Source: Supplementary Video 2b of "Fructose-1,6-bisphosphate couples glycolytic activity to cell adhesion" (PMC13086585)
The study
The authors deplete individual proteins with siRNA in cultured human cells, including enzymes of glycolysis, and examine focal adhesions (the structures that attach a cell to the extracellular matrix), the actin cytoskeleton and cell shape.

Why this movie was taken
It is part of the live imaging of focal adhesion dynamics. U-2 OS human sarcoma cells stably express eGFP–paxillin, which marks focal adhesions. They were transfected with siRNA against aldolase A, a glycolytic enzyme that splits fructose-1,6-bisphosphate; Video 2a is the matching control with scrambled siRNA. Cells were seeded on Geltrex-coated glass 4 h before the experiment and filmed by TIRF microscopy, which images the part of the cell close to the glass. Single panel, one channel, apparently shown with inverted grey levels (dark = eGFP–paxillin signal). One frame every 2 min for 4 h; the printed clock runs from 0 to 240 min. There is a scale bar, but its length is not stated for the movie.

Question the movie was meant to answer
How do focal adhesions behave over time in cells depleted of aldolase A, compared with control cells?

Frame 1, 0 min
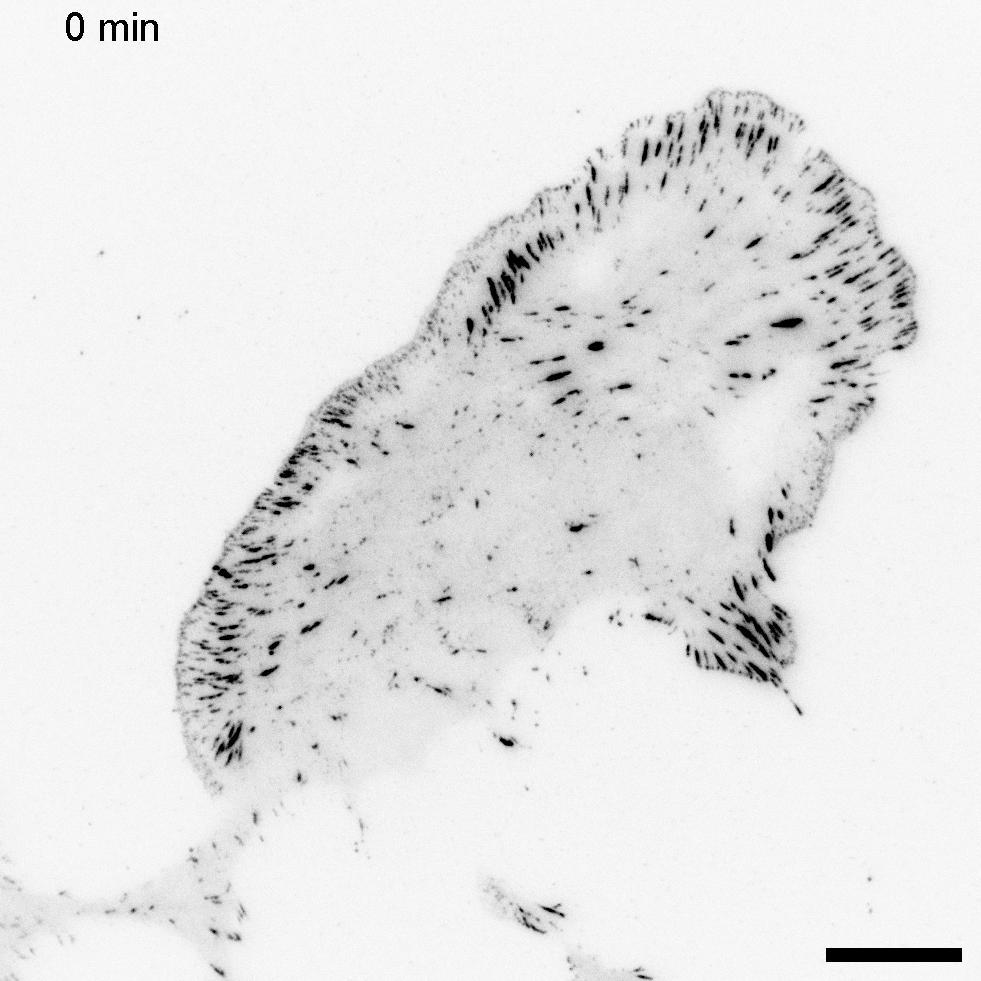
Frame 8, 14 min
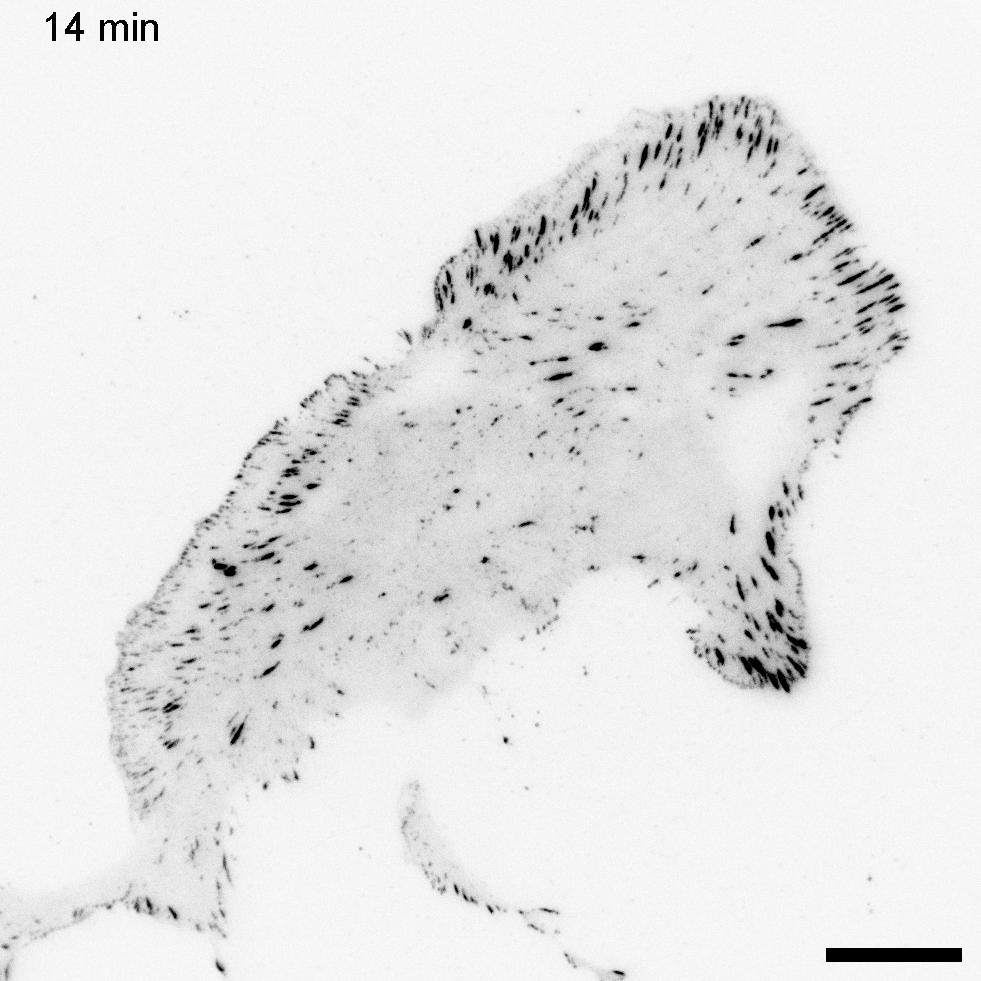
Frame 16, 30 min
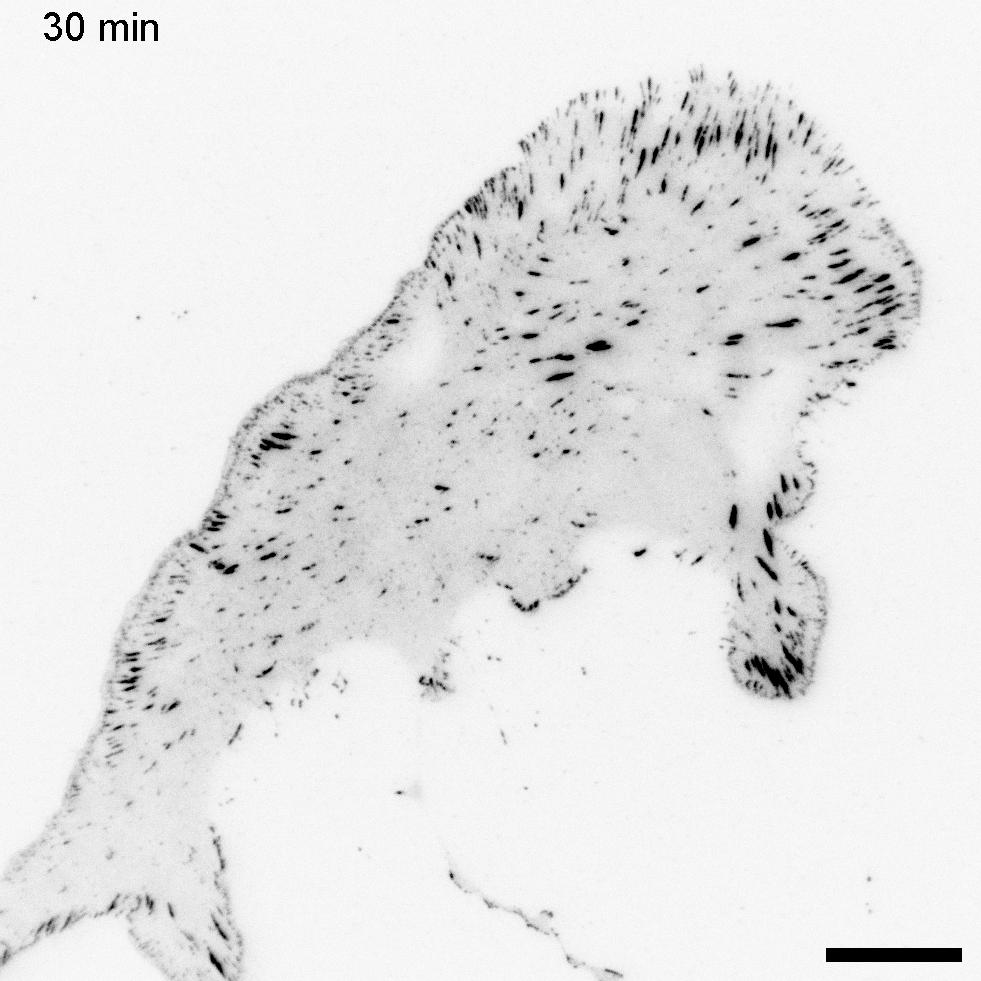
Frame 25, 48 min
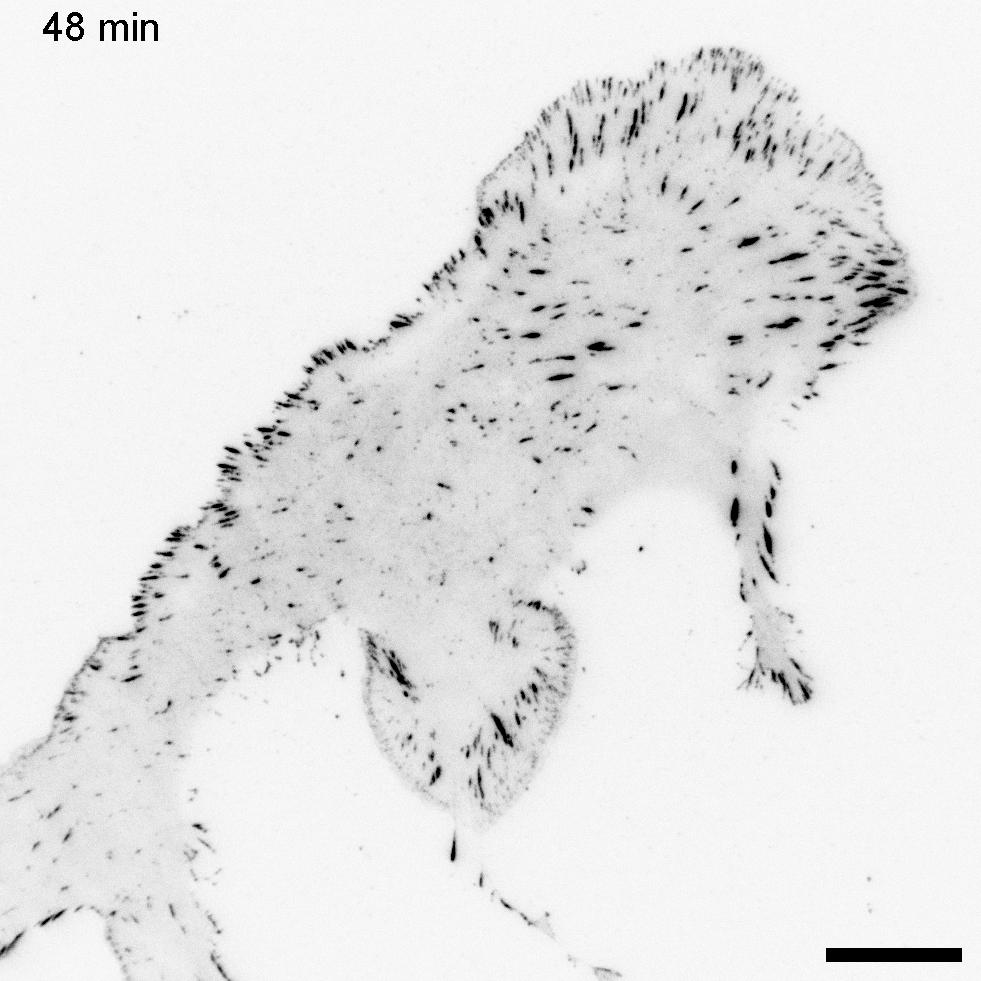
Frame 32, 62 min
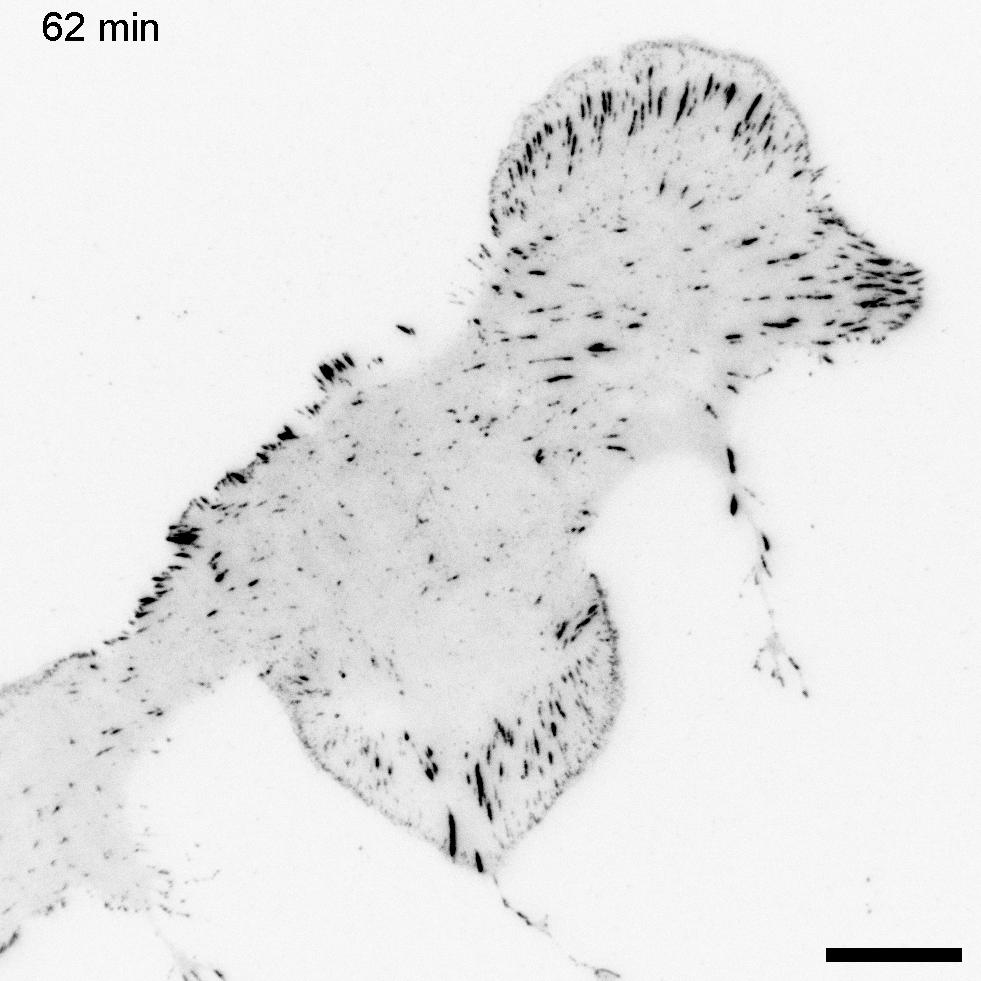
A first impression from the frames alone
A detached-looking fragment creeps toward the cell, and the cell's new front starts close to where its tip had reached. Seen: between 0 and about 20 min the crescent stretches along its fibre and its leading tip moves toward the cell, by eye more than one scale-bar length, with fine paxillin along its rim. It then collapses to a fibre at about 24-28 min. From 30-34 min a bud on the previously quiet concave margin, next to this fibre, becomes the dominant front. The notes describe the collapse but not the directed advance beforehand. Inference: a remnant or process with its own adhesions may crawl along a fibre toward the cell and leave contacts, cytoplasm or tension that triggers the new front. Known: cell fragments without a nucleus can crawl. Alternatives: the fragment is a neighbour's process or is joined to this cell above the TIRF layer, or the match in place and time is chance.

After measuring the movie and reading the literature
A thin outlying process precedes a new front
Once in this movie, a thin flap with its own adhesions moved toward the cell's rear and collapsed minutes before the cell pushed out a new front near that spot; most new fronts form with no such flap nearby, so it may be coincidence, and whose flap it is remains unproven.

The tests that bear on cause and ownership come first. A link between crescent and cell before the bud was sought and not found. Of 13 protrusion onsets in this movie, 2 had a separate object within 60 px in the previous 10 min, against 1.06 expected from margin positions; across four movies it is 3 of 40, against about 1.1. New fronts therefore usually form without such an object, and no clear enrichment is shown. Cutting the strand, a membrane dye and a wider field would decide, and cannot be done here.

What is seen is real. A paxillin-rimmed crescent off the concave margin moves its tip about 184 px, 1.36 scale bars, toward the cell in 20 min and closes the gap from about 100 to about 20 px. It collapses at 24-28 min to a knot on a strand. At 30 min a bud appears on the facing margin, 35 px from the point nearest the tip, within the closest 6-11% of that margin, and grows to over 21,000 px. But the tip had already withdrawn, and a second, smaller bud 158 px away had started slightly earlier. This is one event in one cell, chosen after seeing it.

A strand joins knot and bud at frame 16, about twice background contrast, and again at frames 17 and 19 but not 18. By eye the bud then follows the old fibre; automatic apex tracking did not confirm this.

The same movie has one look-alike whose origin can be followed. A swelling on the cell's own retraction fibre belongs to the cell mask at frames 98-110, looks detached at 112-116, and is joined again by 118. A detached look is thus not proof of a fragment. I infer that the crescent is probably a tethered process of this cell, though a neighbour's process is not excluded. Controls also show fibre swellings and re-spreading, so depletion is not needed for these components; the full sequence was in none of three other movies.

The paper uses this bud as its Fig. 4e example, beginning after the collapse, and the passages read do not discuss the crescent. Re-spreading along retraction fibres is known, as is return to footprints. What is left as new is a single incoming lamella on a strand before a bud; that it triggers the front is untested and unlikely.

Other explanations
1. Neighbour's process from off frame, about 20%. For: strand runs off the lower edge. Against: look-alike; the cell later absorbs the knot. Not excluded.
2. Truly separate crawling fragment, about 10%. For: own adhesions, directed advance. Against: always strung on a strand.
3. Artefact, under 3%: smooth 10-frame movement, static debris.
Separate question, cause, cutting across ownership: that the crescent or its collapse sets the bud's site, about 12%. For: nearest 6-11% of margin, onset 2-6 min after collapse. Against: 2 of 13 onsets near separate objects vs 1.06 expected, an earlier bud elsewhere, a post hoc match, one event. Coincidence or a shared site preference is more likely.

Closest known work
Nearest opened: PMC7614879 (passages): daughter cells re-spread along retraction fibres to reoccupy the mother's footprint. Same: protrusion follows strands. Differs: after mitosis, no incoming lamella.
PMC8257581 (opened, passages): footprints favour polarity toward visited ground. Same: return to earlier ground. Differs: patterned substrates, no tethered process.
Not opened, abstracts only: PMC7617726, PMC9950420, swellings of retraction fibres become migrasomes, no new front described; PMC5206284, model of moving lamellipodial fragments, no cell to rejoin.
Left as new: one incoming, strand-borne lamella moving toward the rear and collapsing minutes before a bud. Not found in limited searches.

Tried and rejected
Onset test gave no clear enrichment; it misses small objects under 300 px and thin strands, uses one distance (60 px), and detects only 1 onset in movie 1b, so it is weak evidence. It still found the bud that can be seen. First tip tracker caught debris in frames 2, 6-9, 17; rerun still wrong in frames 1 and 3, not used. Strand search before f16 and in f18 not above controls. Automatic apex tracking jumped after f20; it offers no support for bud-on-strand, which rests on eye. Cusp detector unreliable at f1 and from f11. Gain-2 sheet hid faint signal. Cytoplasm transfer not measured: TIRF signal is not volume.

